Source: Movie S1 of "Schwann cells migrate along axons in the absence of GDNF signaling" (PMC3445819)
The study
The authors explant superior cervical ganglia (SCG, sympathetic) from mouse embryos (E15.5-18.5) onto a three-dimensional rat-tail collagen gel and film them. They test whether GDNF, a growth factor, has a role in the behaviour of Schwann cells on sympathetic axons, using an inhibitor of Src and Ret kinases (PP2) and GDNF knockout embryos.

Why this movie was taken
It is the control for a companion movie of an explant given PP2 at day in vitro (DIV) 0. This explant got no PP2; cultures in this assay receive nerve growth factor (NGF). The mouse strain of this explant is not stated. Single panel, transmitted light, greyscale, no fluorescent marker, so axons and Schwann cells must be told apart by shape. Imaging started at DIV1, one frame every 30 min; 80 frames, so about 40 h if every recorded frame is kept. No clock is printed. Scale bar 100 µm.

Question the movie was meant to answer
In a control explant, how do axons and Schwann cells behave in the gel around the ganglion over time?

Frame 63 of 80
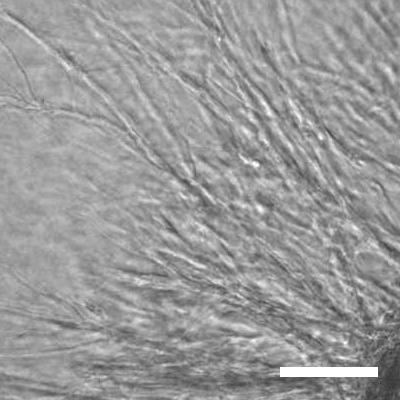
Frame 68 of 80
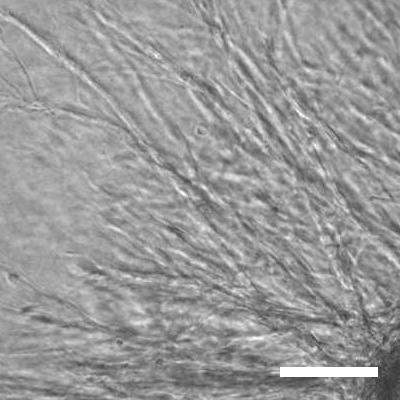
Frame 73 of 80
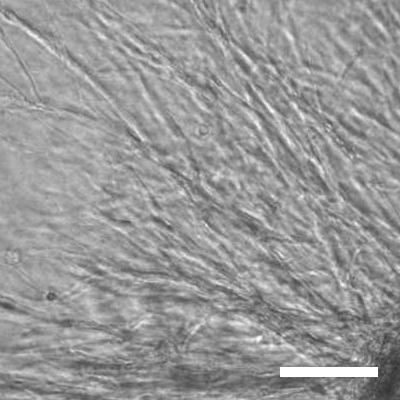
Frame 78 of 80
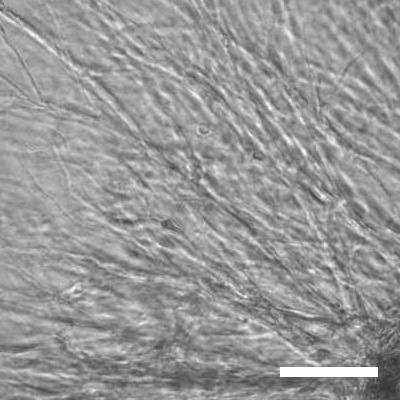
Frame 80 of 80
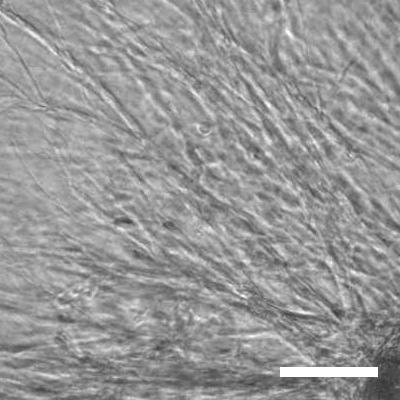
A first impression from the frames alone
A small round body moves sideways through the gel and stays round: an amoeboid cell rather than debris?. A round refractile body about 10 µm wide lies by the upper prong at frame 70. In frames 73, 75 and 77 a similar round body lies progressively farther off the prong, roughly tangential to the radial axons. The net shift is about 45-50 µm in 3.5 h, near 15 µm/h if it is one object. The notes favoured loose debris, but a set collagen gel should hold a 10 µm particle in place while nearby axon shafts stay still, so directed movement suggests active motility. A Schwann cell on an axon should be elongated and follow the axon. A round cell crossing open gel looks more like amoeboid migration, for example a ganglion-resident macrophage or a cell that has lost axon contact. No such cell type is in the background. The path is not straight and links between frames are uncertain.

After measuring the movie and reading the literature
Moving round body is probably a rounded cell
One small round body shifts about 50 µm sideways near the edge of a nerve explant after sitting still for an hour; it is probably an ordinary glial cell that rounded up, but neither its identity nor its being alive could be tested.

Three things that would decide the biology could not be tested here: what cell this is, whether it is alive, and whether it is the same object in each 30-minute frame. The account below rests on one body.

The body is real and it moves. Among 608 control discs of the same gel none exceeded 11 grey levels; the body gives 20-50 in frames 70-77. One object per frame was detected in 10 of 10 frames from 68 to 77, and none in the 38 frames before, with a threshold set afterwards. From 70 to 77 it shifts about 50 µm, while a stationary ring moves 3 px and axon patches up to 6 px, in another direction.

The motion is not progressive. If it is one object, it sits near the prong tip for an hour, moves at 21-36 µm/h for two hours, and stops. It is near-round in most frames, as the reader said, but irregular at 75, and it turns from a compact bright spot into a wide ring. Defocus could cause that.

The reader missed a possible history. From frame 59 a granular, branching cell moves outward near the prong, and at 68-69 a body lies at the tip where the round one appears. A second body is there too, so the link is not secure.

Cells do round up in these cultures: I found four events in three of five other movies, with two separating bodies after two of them. None of the four crossed open gel. The survey was selective, and S4 was barely sampled.

I favour a living, Schwann-lineage cell in a passing rounded phase (50%; living cell of any kind 65%). Mitosis is possible, but no daughters are seen. A macrophage is not excluded, and speed does not separate the two. Debris or a dying cell also remains: the bright compact phase and growing ring fit it, the authors report debris in controls, and a dark body nearby creeps about 9 px. That the body moved five times farther argues against passive carriage but does not exclude it. Faint fibres cross the area, so 'open gel' is not shown either.

The paper uses this movie for migration along axons only; Figures 2, 3, 4 and 6 show migrating, dividing and dying cells. The group's earlier paper covers the same processes, and isolated Schwann cells are known to move without axons and change shape quickly. What remains new is one unexplained shift, of low interest. Marked cells filmed every 5 minutes in z would settle it.

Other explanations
1. Macrophage or other amoeboid non-glial cell, about 15%. For: round, moves off the prong, changes texture. Against: nothing decisive; the speed (21-36 µm/h) overlaps that of the cell on the prong (13-65 µm/h), so speed does not discriminate. The paper does not mention macrophages.
2. Dying or detached cell, or debris, carried passively or along a gel surface (ganglia 'onto/in' gel), about 18%. For: bright compact phase, then growing ring; nuclear debris reported in controls, possibly pushed by axons; the dark body on the prong creeps about 9 px. Against: about 49 px against 9 px for that body and 3 px for the stationary ring; stop-go steps; but these two are not proven inert.
3. Different objects crossing focus, about 16%. For: jumps, size change, two bodies at 68-69. Against: one detection per frame where there were none in 38 frames.
4. Drift, about 1%: excluded by landmarks.

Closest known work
Nearest: PMC3241675 (opened in part), the same group's SCG explants with S100-GFP time-lapse, BrdU, pHH3 and TUNEL. Same: migrating, dividing and dying Schwann cells in this assay. Differs: the passages read describe no rounded body off axons; its movies were not seen.
PMC3522601 (passages opened): isolated rat Schwann cells on laminin migrate without axons and switch between unipolar, bipolar and multipolar shapes, sometimes within half an hour. Differs: flat substrate, no round migrating form in the passages read.
PMC3445819: source, opened.
PMC2515305: not opened, abstract opening only; migration from pelvic ganglion explants on collagen gel.
Searches on macrophages in ganglion explants and amoeboid Schwann cells in 3D collagen gave no direct match.
Left as new: only one unmarked body's off-prong shift, with no demonstrated cause.

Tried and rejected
Drift and noise as explanations. 'Does not stay round' as a strong claim: narrowed, because only frame 75 of 70-77 is clearly irregular. Automated centroids at 73 and 76 were 3-7 px off the ring centre; step speeds use ring centres there, and a mix of centroids and eye positions elsewhere. Radial fits at 70-73 reached the minimum allowed radius (3 px), and those at 70-71 also reached or neared the edge of the position search, so those sizes are not measurements. The forked cell at 67 and two bodies at 68 as a division: not claimed, since two crossing cells would look alike. Link to the blur at 78-79 (about 33 px away): not accepted.

